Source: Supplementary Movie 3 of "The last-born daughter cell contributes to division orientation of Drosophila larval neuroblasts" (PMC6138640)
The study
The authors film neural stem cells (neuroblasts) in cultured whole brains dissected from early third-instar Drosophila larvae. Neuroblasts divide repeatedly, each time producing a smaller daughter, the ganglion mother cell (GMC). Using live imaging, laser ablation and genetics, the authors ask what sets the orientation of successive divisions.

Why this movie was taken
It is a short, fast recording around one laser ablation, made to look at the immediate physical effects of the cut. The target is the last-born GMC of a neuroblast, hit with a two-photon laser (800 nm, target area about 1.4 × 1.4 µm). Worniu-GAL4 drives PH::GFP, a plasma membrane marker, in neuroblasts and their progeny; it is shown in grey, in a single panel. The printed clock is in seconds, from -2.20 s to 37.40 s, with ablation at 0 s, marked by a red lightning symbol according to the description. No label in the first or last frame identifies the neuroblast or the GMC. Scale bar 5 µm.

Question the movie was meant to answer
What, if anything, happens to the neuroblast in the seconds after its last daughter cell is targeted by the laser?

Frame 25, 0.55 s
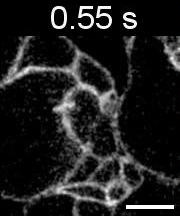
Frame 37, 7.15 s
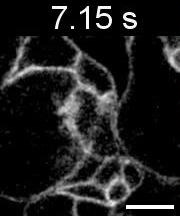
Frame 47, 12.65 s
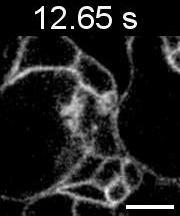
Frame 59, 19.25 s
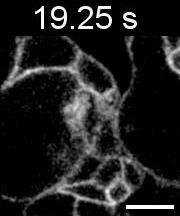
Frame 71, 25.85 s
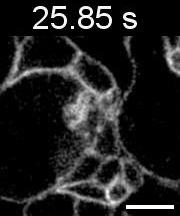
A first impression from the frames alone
The neuroblast flows slowly into her wounded daughter's space, with no elastic recoil. Seen: the cut lies on the GMC's far border, yet the untouched neuroblast-side interface moves toward it, starting at about 2-4 s, reaching half its shift by about 10 s and levelling off near 1 µm after about 26 s. Known: release of a tense cortex normally gives its fastest movement at once. Inference: a delayed, decelerating shift fits gradual leakage of GMC volume or turgor, so the GMC had been pushing into its mother. If so, GMC ablation removes a mechanical input and changes the mother's shape within seconds, and a later change in division axis could have a mechanical as well as a signalling cause.

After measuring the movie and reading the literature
Stem cell slowly sinks toward its wounded daughter
In one filmed fly neural stem cell, cutting the far wall of its newest daughter let the stem cell's boundary move slowly into the damaged space over about half a minute without a measurable initial jump; the paper already reports such deformation, also after control cuts, and the cause of the slow timing is untested.

The mechanism cannot be tested here: there is no volume, pressure or myosin marker, no z-stack and no sham irradiation, and only one cut was filmed at seconds resolution (1 of 1). What follows is one neuroblast in one plane.

The neuroblast sits against its last-born daughter, the GMC, which bows into it. The laser hits the GMC's opposite wall, shared with another cell. By the first frame after the cut about 3 µm of that wall has lost its signal. The neuroblast-GMC boundary has not jumped: without time smoothing its mean shift is 0.025 µm, and no row band exceeds 0.06 µm. It then moves toward the wound, fastest at 6-10 s, with half-shift at 8-14 s depending on the row, and slows after 26 s. The neuroblast-side edge ends 0.90 µm away, the midline 1.48 µm. The delay, 1.5 ± 0.5 s on the printed clock, is less secure, because one band cannot resolve it and the paper's legend gives about 1.5 s before the first image.

Several measurements limit this. The cortex on the other side of the wound does step inward early, by 0.14 µm locally, then mostly holds. The neuroblast's upper cortex sinks 0.4 µm after about 17 s, a far-right membrane moves up to 0.6 µm late, and the upper cell loses some sharpness, so tilt or focus may affect late positions. The low cells stay mostly within 0.2 µm, and half of the shift occurs before these late changes.

Passive relaxation into a punctured neighbour is the best reading, about 65%. A bowed contact that flattens fits a lost pressure difference, as shown for worm blastomeres. Active contraction of the wounded cell is not excluded. Because this boundary was not cut, lack of recoil does not measure its tension.

The wider idea was anticipated. The paper reports the immediate deformation, shows it at 0 and 9 s, and shows the same after a control ablation. Controls leave the division axis nearly unchanged, 23° (n=27) against 18° (n=35), whereas GMC ablation gives 36° (n=35). Deformation alone is therefore unlikely to explain the axis defect, although its location could matter; the authors themselves consider mechanical constraints. Figures 3 and 5 add GMC ablations on the scale of minutes or hours, without kinetics. None of the four other ablation movies opened can test the time course.

The new part is a time course from one cell, a small addition to a published result.

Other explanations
Active contraction or collapse of the wounded GMC pulling the interface (about 20%): for - lag, bright membrane accumulation at the interface, movement mainly on one side; against - nothing decisive; needs a myosin marker or inhibitor, cannot be tested here. Out-of-plane tilt or z shift as the main cause (about 10%; likely contributes late): for - broad en-face interface, late motion of the NB upper cortex and far-right membrane, top-cell sharpness loss; against - the interface has moved about half its shift while the low cells and the NB upper cortex are still, before 17 s. Whole-field drift, bleaching or freeze frames as the main cause (under 5%): against - low references and pre-cut stability. Elastic recoil of a tense NB-GMC interface: not seen, but that interface was not cut, so the absence of a jump does not measure its tension.

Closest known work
Nearest: PMC6138640 (source; passages and figures opened): same deformation in this same movie, control ablations and the mechanical concern. Left as new: only the time course of one interface in one cell. PMC3254656 (passages opened): C. elegans contact curvature tied to pressure difference by laser fusion and cell killing; same physical idea, other system, no daughter-wound relaxation in the passages read. PMC5680339 (passages opened): cuts of the neuroblast's own cortex in mitosis, myosin response; not ablation of a neighbour. PMC8508713 (review, passages opened): cites internal pressure in dividing neuroblasts; nothing on a GMC push in passages read. PMC9845895 (passages opened): neighbours replace a photo-ablated epidermal cell; no neuroblast kinetics.

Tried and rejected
Effect of temporal smoothing on the missing jump: refitted without smoothing, jump still absent. Hidden fast jump on this interface: none above about 0.06 µm. My first statement that the right cortex hardly moves was too strong: band averaging hid a local 0.14 µm step. An apparent 0.18 µm top-cell step was not reproduced with centroids. Rejected tracks: patch correlation after about 12 s (hit the 0.89 µm search limit); right-cortex value at 36 s, top-cell inner wall, and one low-ring row (peak switching). GMC area loss (0.77 at 28 s) is not an independent volume test because it uses the same edge. Literature searches gave no direct match.

